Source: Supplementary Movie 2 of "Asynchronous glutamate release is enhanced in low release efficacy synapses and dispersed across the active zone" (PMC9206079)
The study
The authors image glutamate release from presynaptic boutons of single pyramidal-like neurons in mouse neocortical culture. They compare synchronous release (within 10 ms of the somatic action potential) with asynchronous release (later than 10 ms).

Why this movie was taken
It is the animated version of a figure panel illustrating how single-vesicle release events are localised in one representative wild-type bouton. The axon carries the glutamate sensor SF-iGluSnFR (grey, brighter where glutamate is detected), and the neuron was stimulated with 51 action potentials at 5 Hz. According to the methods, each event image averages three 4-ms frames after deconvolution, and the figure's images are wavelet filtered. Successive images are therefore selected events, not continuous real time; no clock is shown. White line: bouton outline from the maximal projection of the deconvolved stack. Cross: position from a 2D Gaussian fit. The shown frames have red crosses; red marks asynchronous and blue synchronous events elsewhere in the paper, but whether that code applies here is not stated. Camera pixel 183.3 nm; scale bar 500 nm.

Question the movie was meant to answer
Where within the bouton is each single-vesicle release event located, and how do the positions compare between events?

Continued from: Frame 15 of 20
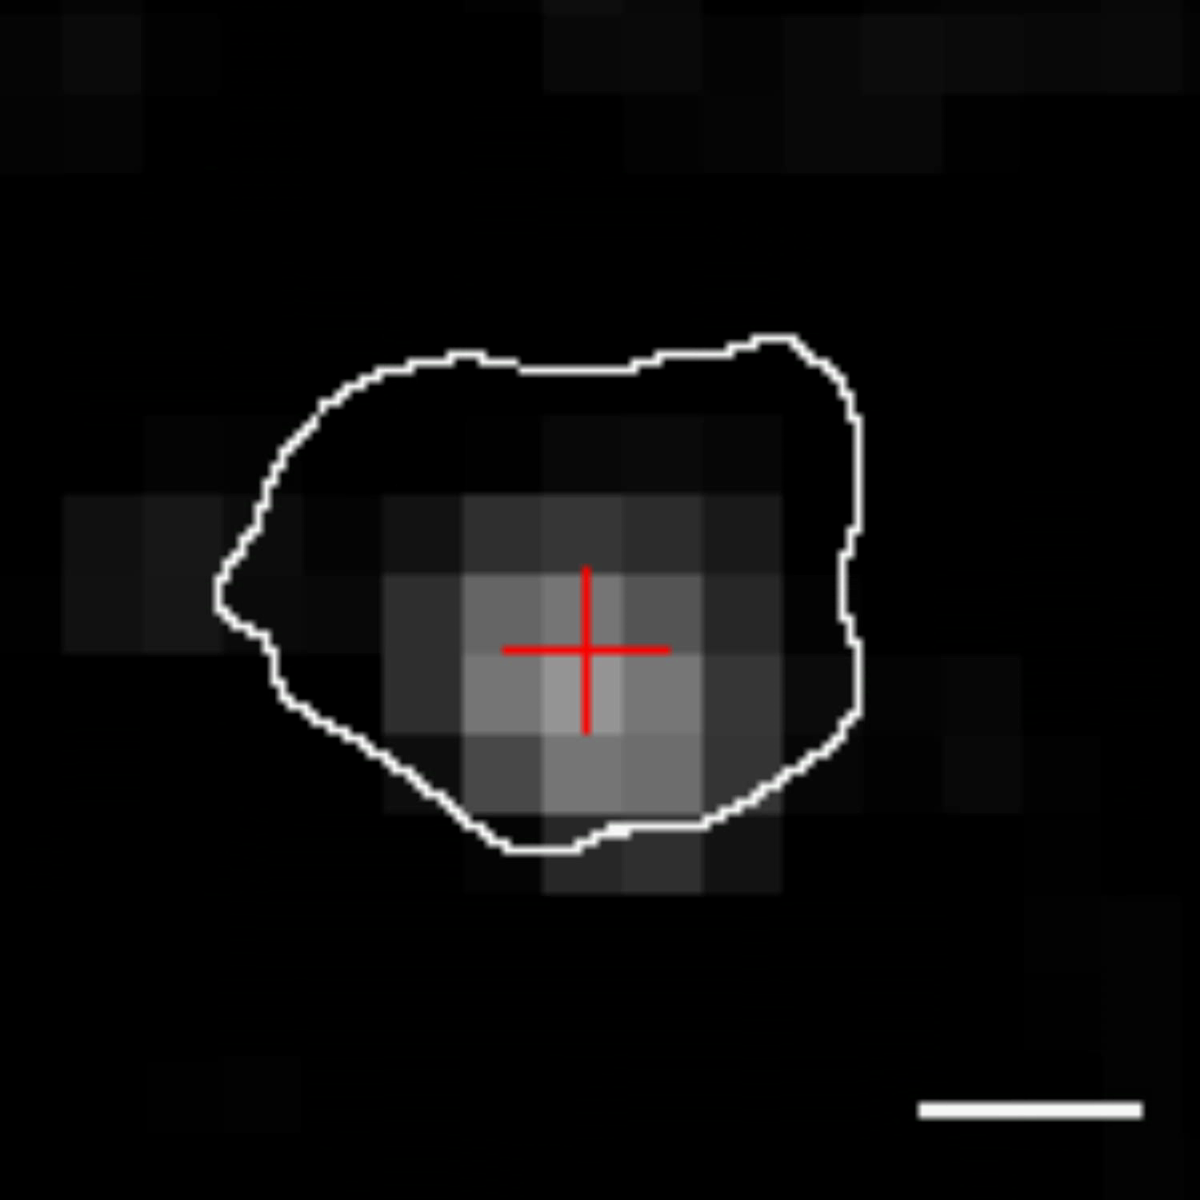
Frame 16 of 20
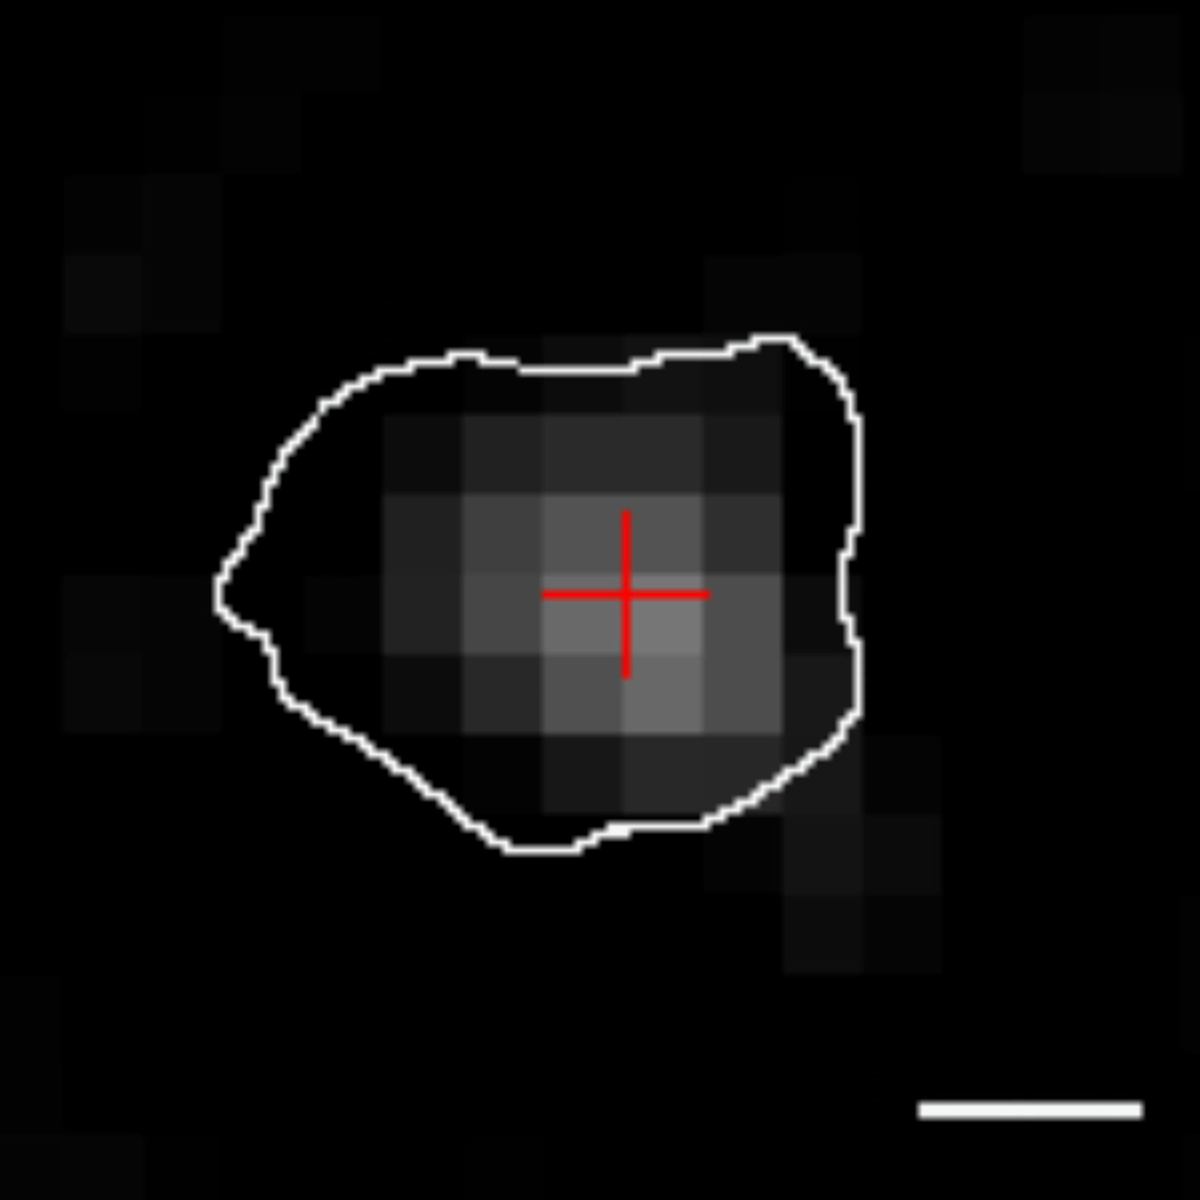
The bouton releases glutamate again, probably asynchronously for a second image in a row, but from nearer its middle than in frame 15. The fitted position moves about 150 nm, and the whole SF-iGluSnFR patch shifts the same way by a similar amount, losing its spill past the outline. Because the fit and the patch agree, the vesicle probably fused at a different docking site in the same active zone, although the shift is still below one camera pixel. The fit comes within about 30 nm of the synchronous event in frame 10, which again suggests that the two modes share ground.

The return inward argues against steady sample drift as the reason for frame 15's edge position. In frames 11 and 12, successive asynchronous fits lay only about 40 nm apart, yet frames 1 and 4 were about 350 nm apart, so this mode is not tied to one spot. Synchronous fits have so far spanned about 215 nm, but the wider asynchronous range rests on two early, poorly centred fits.

The sensor's peak falls by about a fifth and its summed signal by about a tenth, within the range of earlier events. This could reflect vesicle content, fusion timing or noise, and does not by itself suggest depletion.

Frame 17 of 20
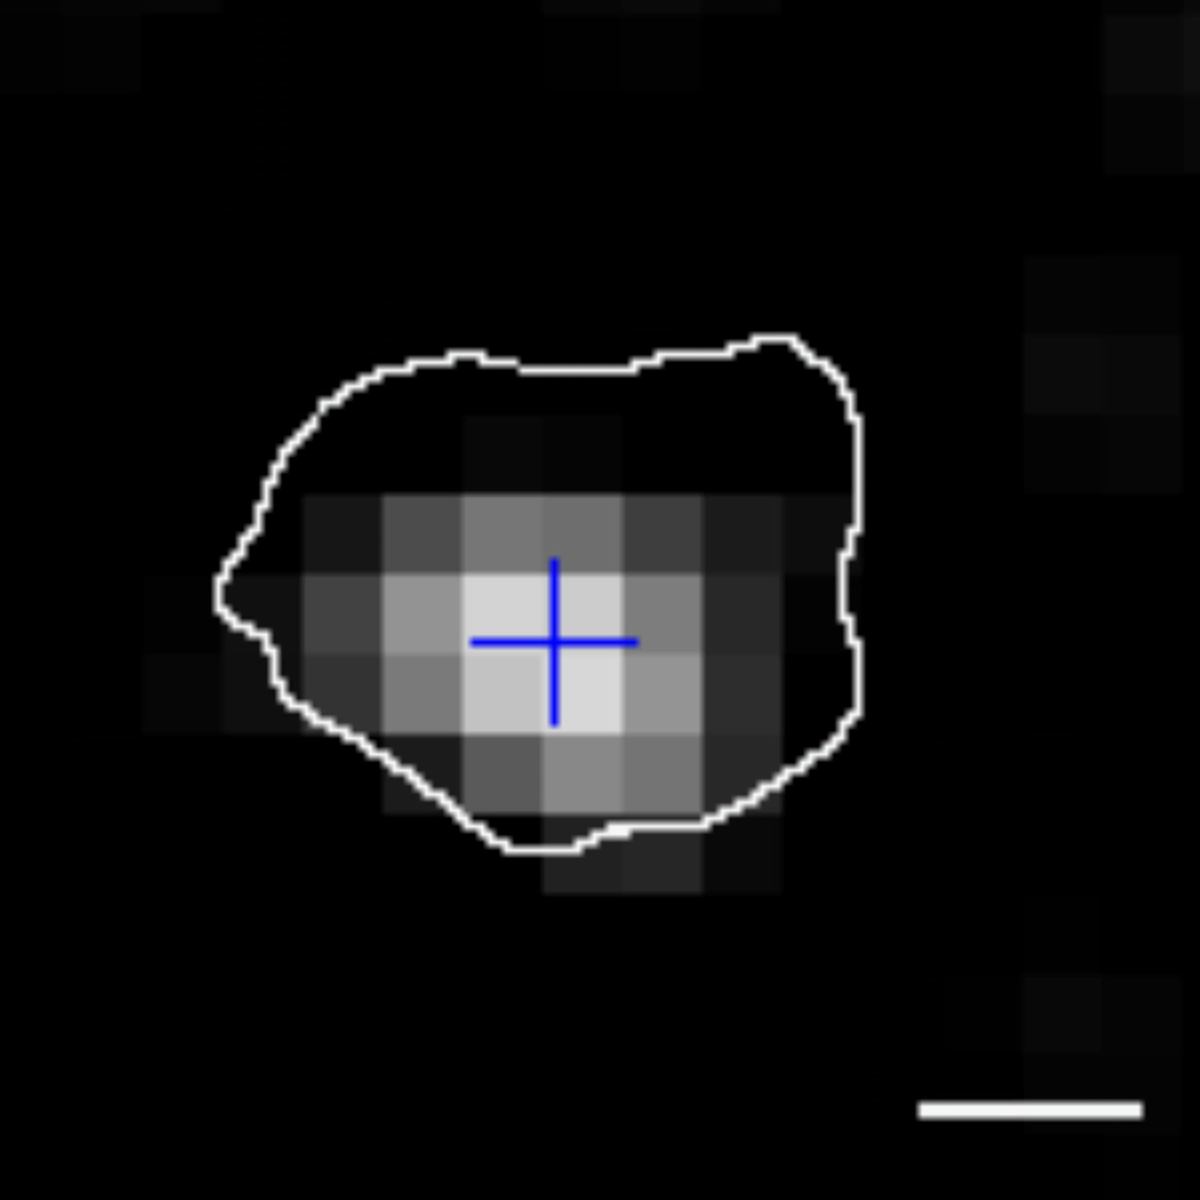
The bouton releases glutamate again, probably synchronously by the cross code, from a site clearly displaced from that of the asynchronous event in frame 16. The fitted position moves about 190 nm, roughly one camera pixel, and the whole SF-iGluSnFR patch shifts the same way by about the same distance. The fit lies within about 40 nm of the centre of the four brightest pixels. A different fusion site within one active zone is therefore more plausible than fitting error, but earlier events of both modes overlapped, so this step alone does not separate them.

The sensor's peak rises by about four-fifths and its summed signal by about three-quarters, so the bouton can still release strongly. This is its largest response so far, about 40% above the average of its earlier localised events and therefore short of what two average vesicles would give. A fuller vesicle, better-matched fusion timing, or two vesicles fusing too close together to resolve could explain the increase. The single compact patch cannot exclude the last possibility, even though the event was analysed as one vesicle.

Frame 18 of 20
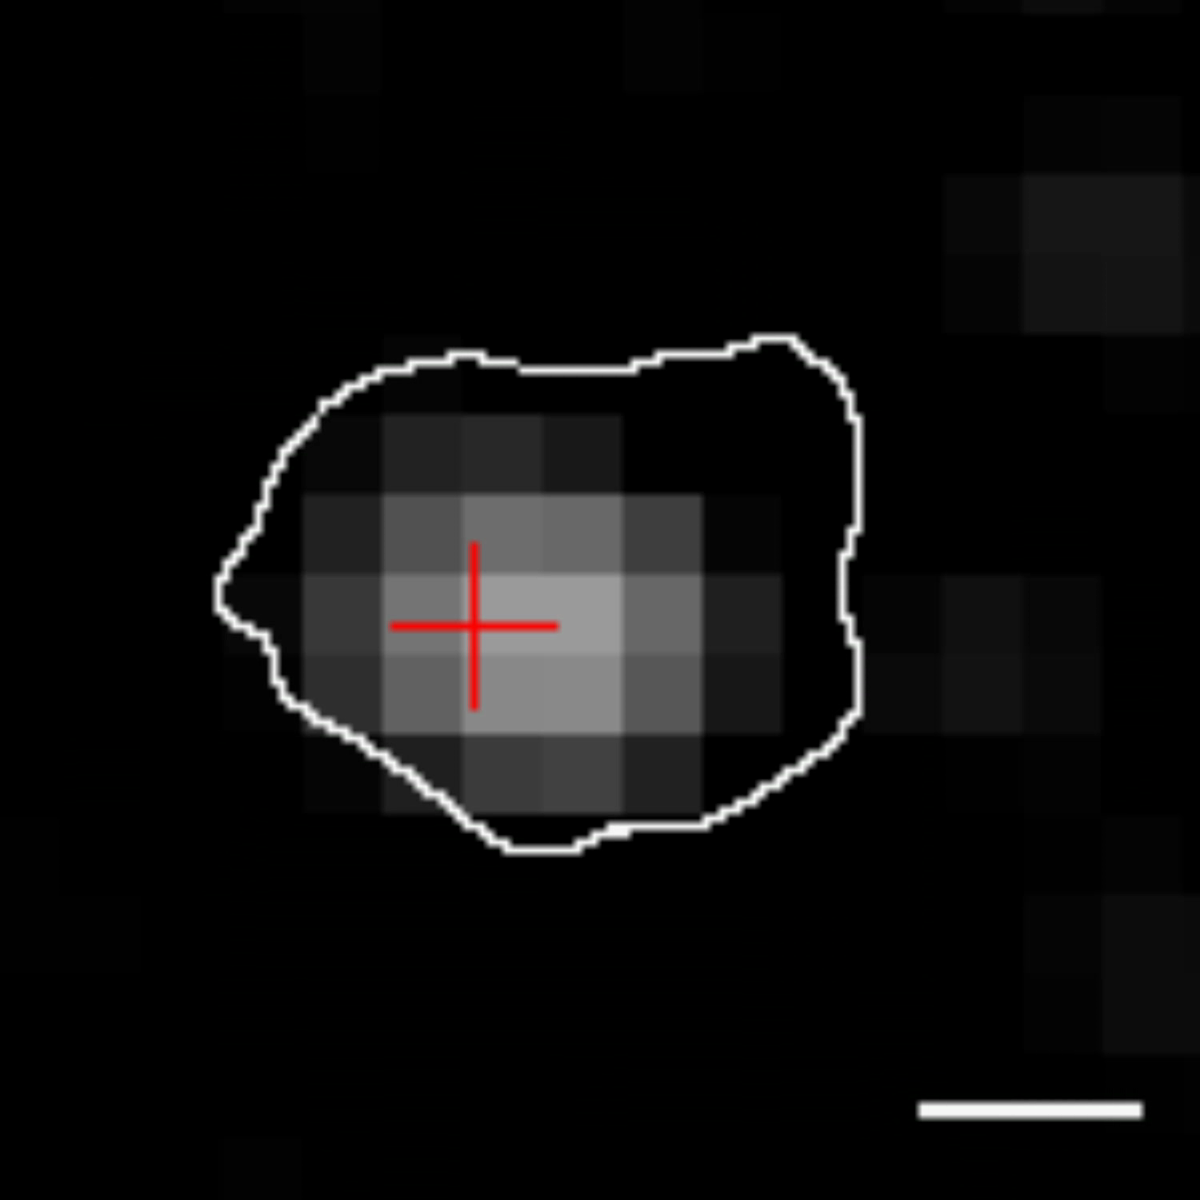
The bouton releases glutamate again, probably asynchronously by the cross code, from much the same region as the strong synchronous event in frame 17. The same four pixels are brightest in both images, and the intensity-weighted centre of the SF-iGluSnFR patch moves only about 80 nm. Vesicles fusing early and late therefore probably used the same or neighbouring docking sites in one active zone.

The fitted position moves further, about 180 nm or one camera pixel toward the bouton's tapered end, and lies roughly 150 nm from the peak. Noise, or a slight spread of signal to that flank, may have pulled it. Unlike the step into frame 17, fit and patch disagree, so a separate asynchronous site is poorly supported.

The sensor's peak and summed signal each fall by a little under a third, within the earlier range. Less glutamate content or less favourable fusion timing would explain this; the movie gives no sign that late fusion itself causes it, since frame 11's asynchronous event was sharp.

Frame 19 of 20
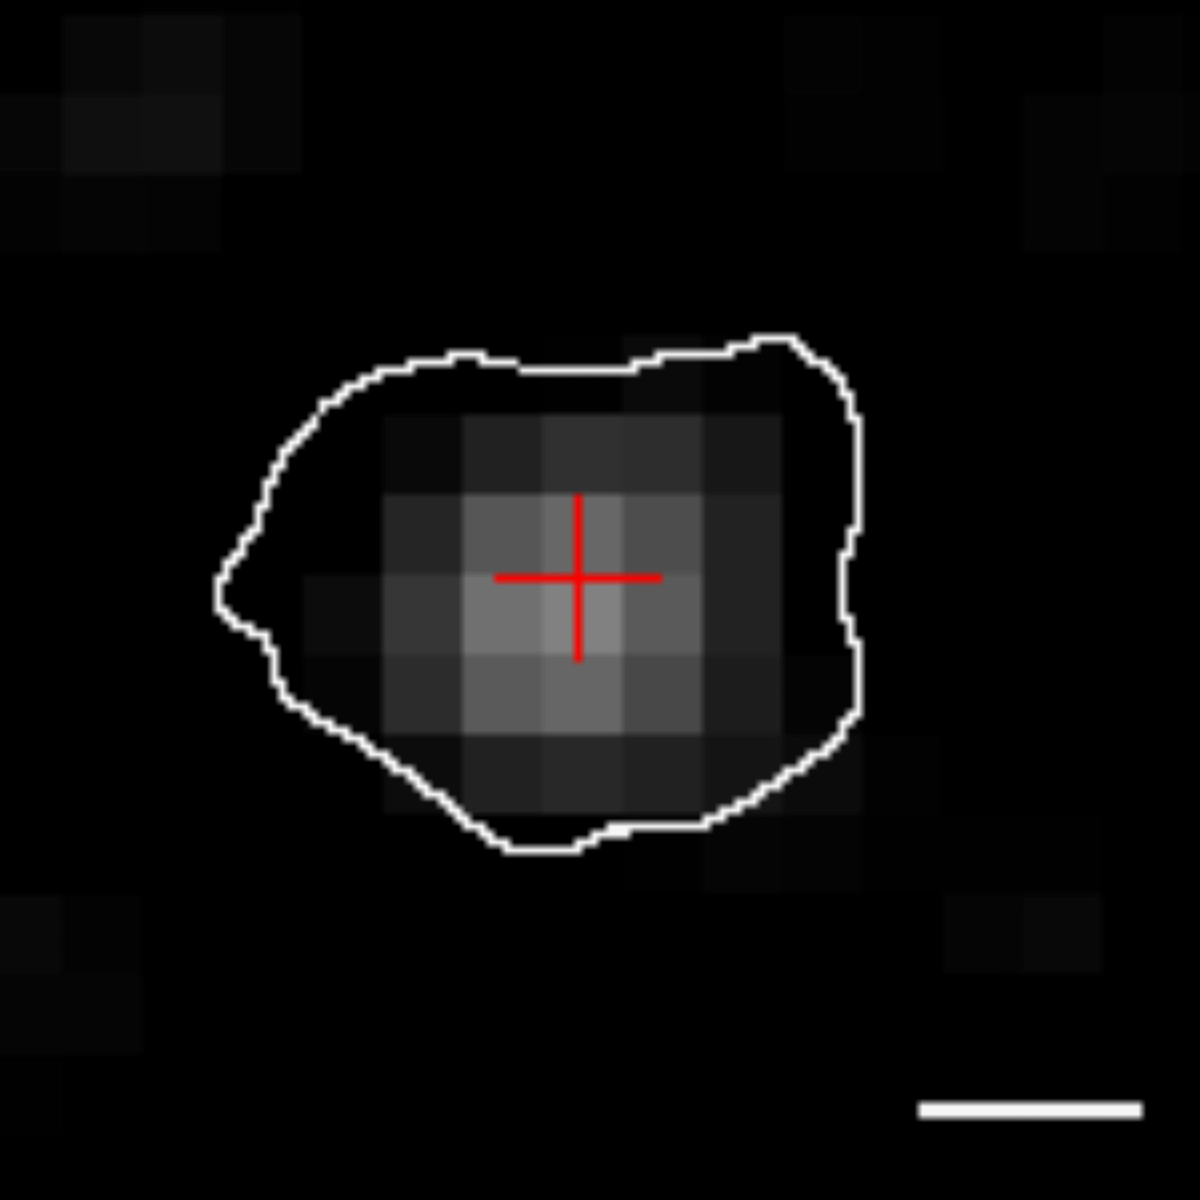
The bouton releases glutamate again, probably asynchronously for a second image in a row, and from much the same central region. The fitted position jumps about 250 nm, away from the tapered end, but the SF-iGluSnFR patch's intensity-weighted centre moves only about 115 nm and the same pixel is brightest in both images. Roughly half of the jump therefore probably reflects frame 18's fit having been pulled off its patch, strengthening the doubt about a separate site there. The rest could reflect a neighbouring docking site in the same active zone, or localisation noise.

This fit is better supported, within about 80 nm of both the brightest pixel's centre and the weighted centre. Fits for consecutive asynchronous events have differed by about 40, 150 and now 250 nm, so fitted positions alone cannot show whether late fusion returns to one site.

The sensor's peak falls by about 15% and its summed signal by about a fifth, within ordinary event-to-event variation.

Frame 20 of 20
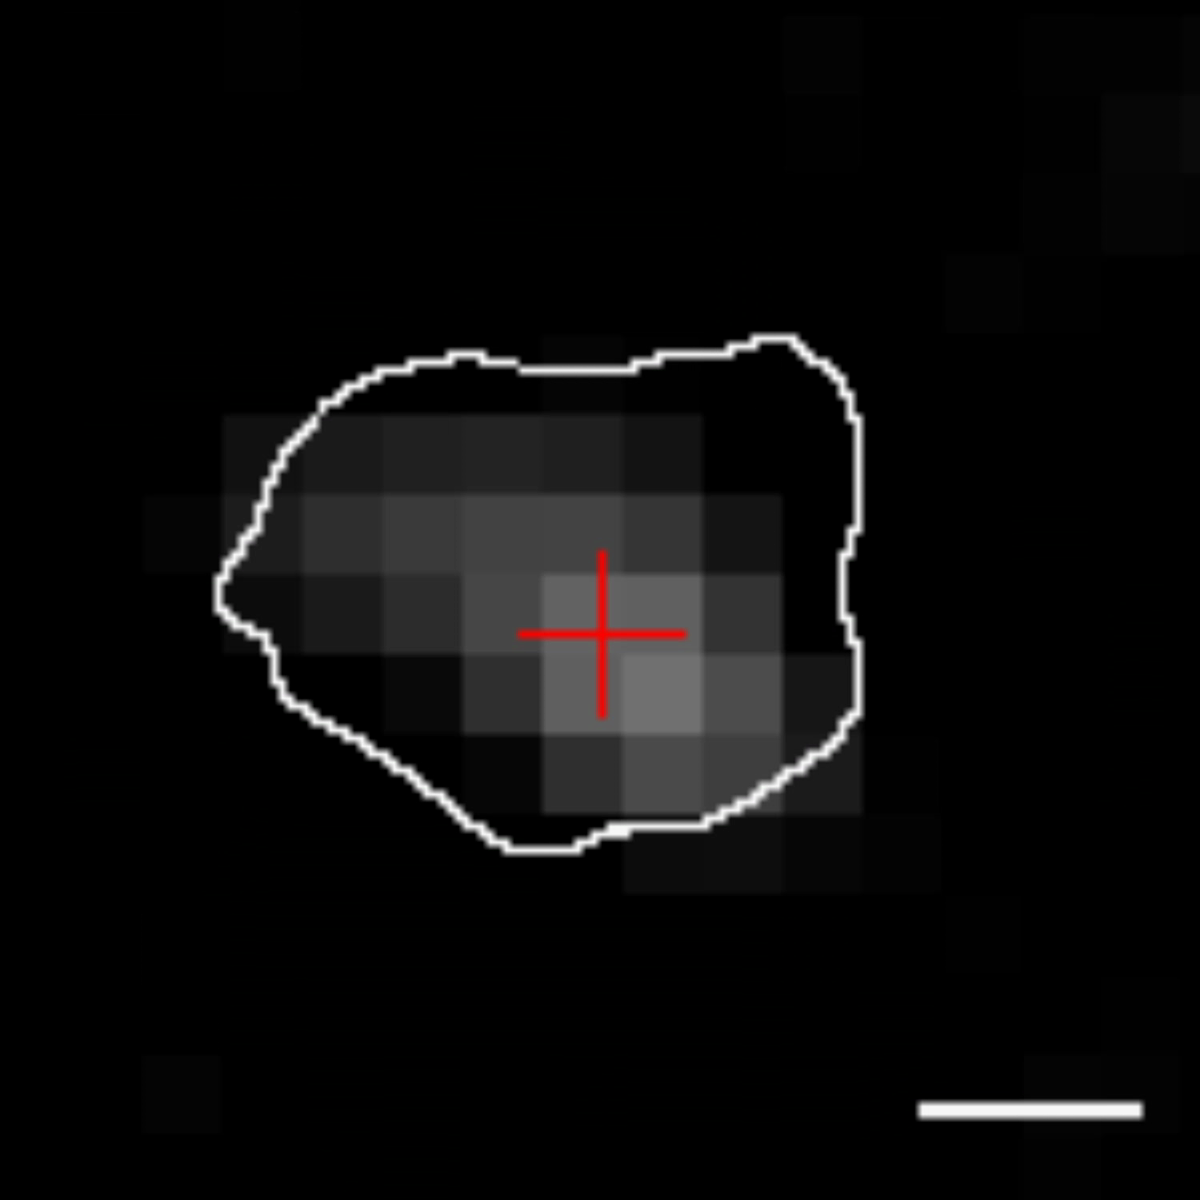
The bouton releases glutamate one last time, probably asynchronously for a third image in a row, but with a different spread. The compact central SF-iGluSnFR patch has become elongated, with a peak nearer the edge opposite the tapered end and a fainter arm reaching back toward that end. Glutamate spreading along the bouton, noise, or a second weak fusion could explain the arm.

The brightest pixel moves about 250 nm and the fit about 135 nm, yet the patch's intensity-weighted centre barely moves, because the arm offsets the shifted peak. This position is therefore insecure: the fit lies nearly 200 nm from the peak. The sensor's peak falls by about 15% while its summed signal changes little, so detected glutamate is more spread out rather than clearly reduced.

Across the movie, both probable modes recur in overlapping regions, mostly central, consistent with several docking sites in one active zone. One bouton cannot settle whether their distributions differ slightly, and selected images cannot give release probability.

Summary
The bouton turns action potentials into glutamate release: calcium entry makes docked vesicles likely to fuse, and SF-iGluSnFR on the axon surface reports the released glutamate. In other work, synchronous release depends on vesicles near calcium channels, and asynchronous release on slower or residual calcium. There is no clock, so times are frame numbers. By the cross code, if it applies, the bouton shows 19 localised events: nine probably synchronous and ten asynchronous. Early release (frames 1, 2 and 4) lay toward an edge, with frames 1 and 4 about 350 nm apart, while frames 3 and 5 lay nearer the middle. Frame 6 held only a weak, spread signal with no fitted position, perhaps a release too weak to localise or a failure. Strong central release returned in frame 7, and frames 8–14 stayed mostly central. Frame 15 lay nearer the edge, frame 16 moved inward, and frame 17 was the largest response. The last three events (frames 18–20) were probably asynchronous and progressively dimmer at their peaks, but event size showed no trend over the whole movie.

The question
This movie answers the question partly. The fitted positions scatter around the bouton's middle, half of all pairs lying within about 140 nm and the furthest (frames 4 and 18) about 440 nm apart. Fit and patch agree best in frames 3, 7, 11, 13 and 17, and worst in frames 1, 2, 12 and 18; frame 20 is insecure because it is elongated. The steps from frame 5 onward that carry fit and patch together, such as 16 to 17, support more than one fusion site without proving it, since noise in the image moves both. In other work SF-iGluSnFR localises about threefold less precisely than a vesicular marker with 27-nm precision [PMC10174687], which could account for much of this scatter. The probable modes overlap: frames 2 and 9, one of each class, share nearly the same fit, and the class averages lie only about 50 nm apart, no more than chance shuffling gives. Asynchronous fits look more widely spread, but mainly through frames 1, 4 and 18, and not beyond chance. Several docking sites in one active zone fit best, but no active-zone marker shows this. Central placement is partly expected if the outline comes from the release signal itself. Any small synchronous–asynchronous difference needs many boutons; in hippocampal boutons, other work found that asynchronous events shared few sites with synchronous ones and, within the active zone, lay nearer its centre [PMC10174687].

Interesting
First, five of the last six events (frames 15–20) are probably asynchronous, against four of the first ten. If image order follows the train, residual calcium may have built up or fast-releasing vesicles run down; in hippocampal cultures the asynchronous share does grow along a 20 Hz train [PMC8452306]. Confidence is low, because so few events could give this by chance and the images were selected. Plot spike-to-event delay against spike number in many boutons, with and without the slow calcium buffer EGTA, which reduces asynchronous release [PMC10972563].

Second, summed signal rises by about three-quarters between frames 16 and 17, although both patches are compact. Across the movie it varies twofold, with a spread of about 20% around the mean, and frame 17 is about 40% above that mean. Vesicle content or frame timing could explain this, and two nearby fusions remain possible. Confidence in the variation is moderate, in its cause low; lower external calcium and see whether the large events disappear, while matching fusion time within frames.

Third, glutamate signal forms an elongated arm in frame 20, nearly twice as long as wide, whereas the other localised patches reach at most about 1.6. A weak second fusion is possible, but noise or diffusion is equally plausible. Confidence is low; fit one- and two-site models to unfiltered images, and compare with spontaneous single-vesicle events.

